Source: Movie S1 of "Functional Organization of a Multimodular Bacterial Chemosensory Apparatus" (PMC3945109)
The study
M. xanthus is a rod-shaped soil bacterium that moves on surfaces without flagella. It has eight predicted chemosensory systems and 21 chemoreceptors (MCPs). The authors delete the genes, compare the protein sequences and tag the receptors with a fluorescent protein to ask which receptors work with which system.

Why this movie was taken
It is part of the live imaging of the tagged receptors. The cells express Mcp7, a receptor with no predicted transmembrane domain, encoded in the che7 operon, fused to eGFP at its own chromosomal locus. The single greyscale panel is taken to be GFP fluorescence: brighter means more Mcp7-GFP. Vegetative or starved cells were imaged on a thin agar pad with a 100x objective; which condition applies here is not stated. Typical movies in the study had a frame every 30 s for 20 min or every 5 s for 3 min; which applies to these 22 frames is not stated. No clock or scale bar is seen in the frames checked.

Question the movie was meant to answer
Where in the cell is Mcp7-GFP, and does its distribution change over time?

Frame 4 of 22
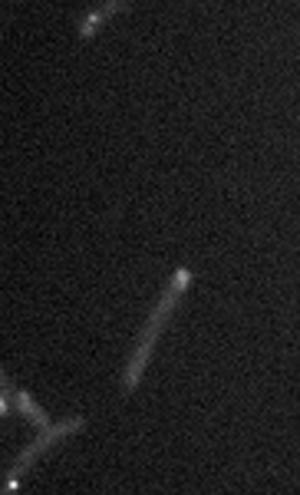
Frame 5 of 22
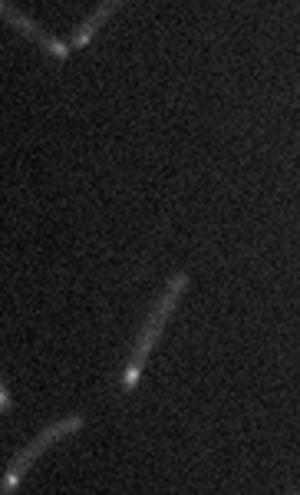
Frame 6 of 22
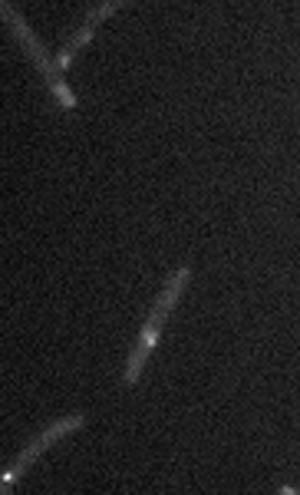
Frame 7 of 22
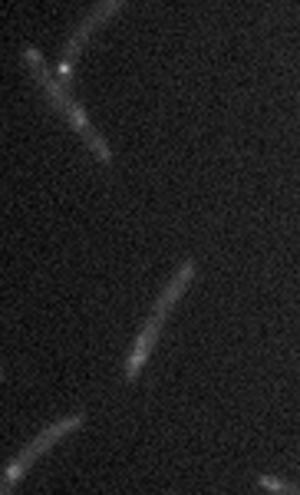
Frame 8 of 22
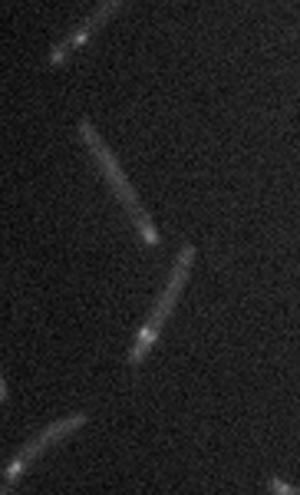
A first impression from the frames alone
The same cluster switches between large jumps and long pauses. Seen: the cluster changes place in every interval from frame 4 to 11 (about 7 to nearly 80% of the cell length). It then stays at the upper pole in frames 11-18 within about 4% per interval, leaves in one interval, and holds still in the interior in frames 19-22. Rod movement is small for most of this period, so gliding does not explain the two regimes. Inference: reversible capture and release, by a polar partner, the nucleoid edge or a change in the cluster or cytoplasm, fits better than one free-diffusion state. This is one cell with few steps.

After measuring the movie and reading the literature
Receptor cluster jumps, then waits at cell pole
In one soil bacterium a bright cluster of the receptor Mcp7 waits at one cell end, wanders across the whole cell within a few frames, returns to the same end for eight frames, and finally stays for four frames at one distance along the cell while moving sideways; waiting at an end was seen in 3 of 3 cells that could be followed, the last stop in only 1.

What cannot be tested comes first: this movie has no DNA stain, mutant, inert particle or clock, so the cause of the pauses is open. All model numbers come from one fully tracked cell.

Mcp7 is a chemoreceptor without a membrane anchor. In the central cell its bright cluster shows the two regimes the first reader described. It crosses 80% of the cell in one interval, wanders in frames 5-10, sits at s about 0.09 in frames 11-18 with steps of at most 3.3% of cell length, then jumps 24% and stays near 0.31. Tracking error is about 0.7%. Two facts were missed. The cluster was already held at that same pole in frames 1-4, while the cell moved fast. And in frames 19-22 it moves sideways across much of the cell width, so it is not frozen.

Does this show capture and release? Free diffusion in a featureless cell fails. Some polar retention is needed, but three kinds tie for frames 1-18: reversible polar binding, unequal attraction of the two poles, and slower movement at the poles (AIC -48.5, -47.6, -47.5). Equal passive wells do worse (-36.8). This corrects my first reading, which rested on a polar-binding model with a coding error (corrected). Over all 22 frames a slow state available anywhere is best, by 3.0-4.6 AIC units over polar binding. That edge rests on three steps in one cell, picked after the fact.

Polar holds appear in 3 of 3 followable cells, large moves followed by a polar hold in 2 of 3, and the interior stop in 1 of 3. The two other movies show membrane receptors and cannot test it.

The paper already reports subpolar Mcp7 clusters and their exceptional mobility, with low-mobility outliers; Fig S8A shows a lasting polar cluster and Fig S7 bright end foci. It does not report switching or dwell times for Mcp7. Elsewhere, enzymes in B. subtilis switch between free and polar-confined motion (PMC8414670), E. coli aggregates are held passively in nucleoid-free poles (PMC3636022), and FrzCD clusters stay on the nucleoid (PMC5716589).

Verdict: the observation is real and its polar part ordinary for this protein. Reversible retention at a pole is supported, its mechanism is not, and the interior second state is a weak lead. The deciding test is a nucleoid stain and many whole cells at a known interval, beside an inert particle of similar size.

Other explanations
1. Reversible polar binding: ties with unequal wells and slow poles in frames 1-18; explains return to the same pole; cannot explain 19-22 (P of an interior run of 3 steps 0.010). The P = 0.54 from a check is withdrawn (coding error). 35%.
2. Passive retention (nucleoid exclusion plus crowding): agrees with the paper's subpolar histogram; symmetric form disfavoured by 8.6-12 AIC units, asymmetric or slow-pole form not. Interior run P = 0.0035 under equal wells. 50%.
3. Lodging at or in the nucleoid edge in 19-22: s about 0.31 is just inside the region poor in Mcp7 clusters; axial confinement with lateral motion fits. No DNA label; 1 cell, 3 steps. 40% for this segment.
4. Chance pause in 19-22: P 0.004-0.05 in the single-D landscapes tried, before allowing for post-hoc choice. 30% for this segment.
5. Frozen or glass-like cytoplasm: against, lateral movement; cell rolling could mimic this and was not excluded. 10%.
6. Different clusters by turns, or re-assembly: about 1.6 clusters per cell in Fig 4B and the frame 7 dip speak for it; one bright spot in nearly every frame against. 15%.
7. Gliding or drift: measured in cell coordinates, and the hold in 1-4 persists during the fastest movement. <5%.
8. Uneven frame intervals: no clock, not testable. 5%.

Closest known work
Nearest: PMC3945109 itself (passages and figures opened): same strain and movie, subpolar preference, highest mobility; leaves unreported only the switching in time and the interior stop.
PMC8414670 (passages opened): B. subtilis enzymes, tracks switching between free and confined motion, slow confined motion at poles; same kind of behaviour, but single enzymes/capsids, much faster, different organism.
PMC3636022 (passages opened): E. coli aggregates, passive diffusion confined to nucleoid-free poles; no whole-cell crossings followed by return in the passages read.
PMC5716589 (passages opened): M. xanthus FrzCD clusters on the nucleoid, displacement within 5% of cell length; DNA-bound, no mobile phase; no Mcp7 passage returned.
PMC3964821 (passages opened): R. sphaeroides cytoplasmic cluster positioned by a ParA homologue.
PMC5966378, PMC4123723: abstracts only. PMC3956598: not available.
Left as new: the time course of one Mcp7 cluster, and a single 3-step interior stop.

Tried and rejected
Rejected as causes: gliding, repeated frames, bleaching, tracking error, uniform one-D diffusion, rigidly fixed interior cluster. Withdrawn: the polar-binding fits of a check (coding error), and the earlier claim that simple equal wells do about as well as two-state models for frames 1-18. Weak point kept: all 'triple statistic' probabilities are small in every model (at most 0.011), as they were chosen post hoc. Could not be run: nucleoid stain, partner deletions, inert particle, known frame interval, many cells. DifA and McpM movies are not comparable.

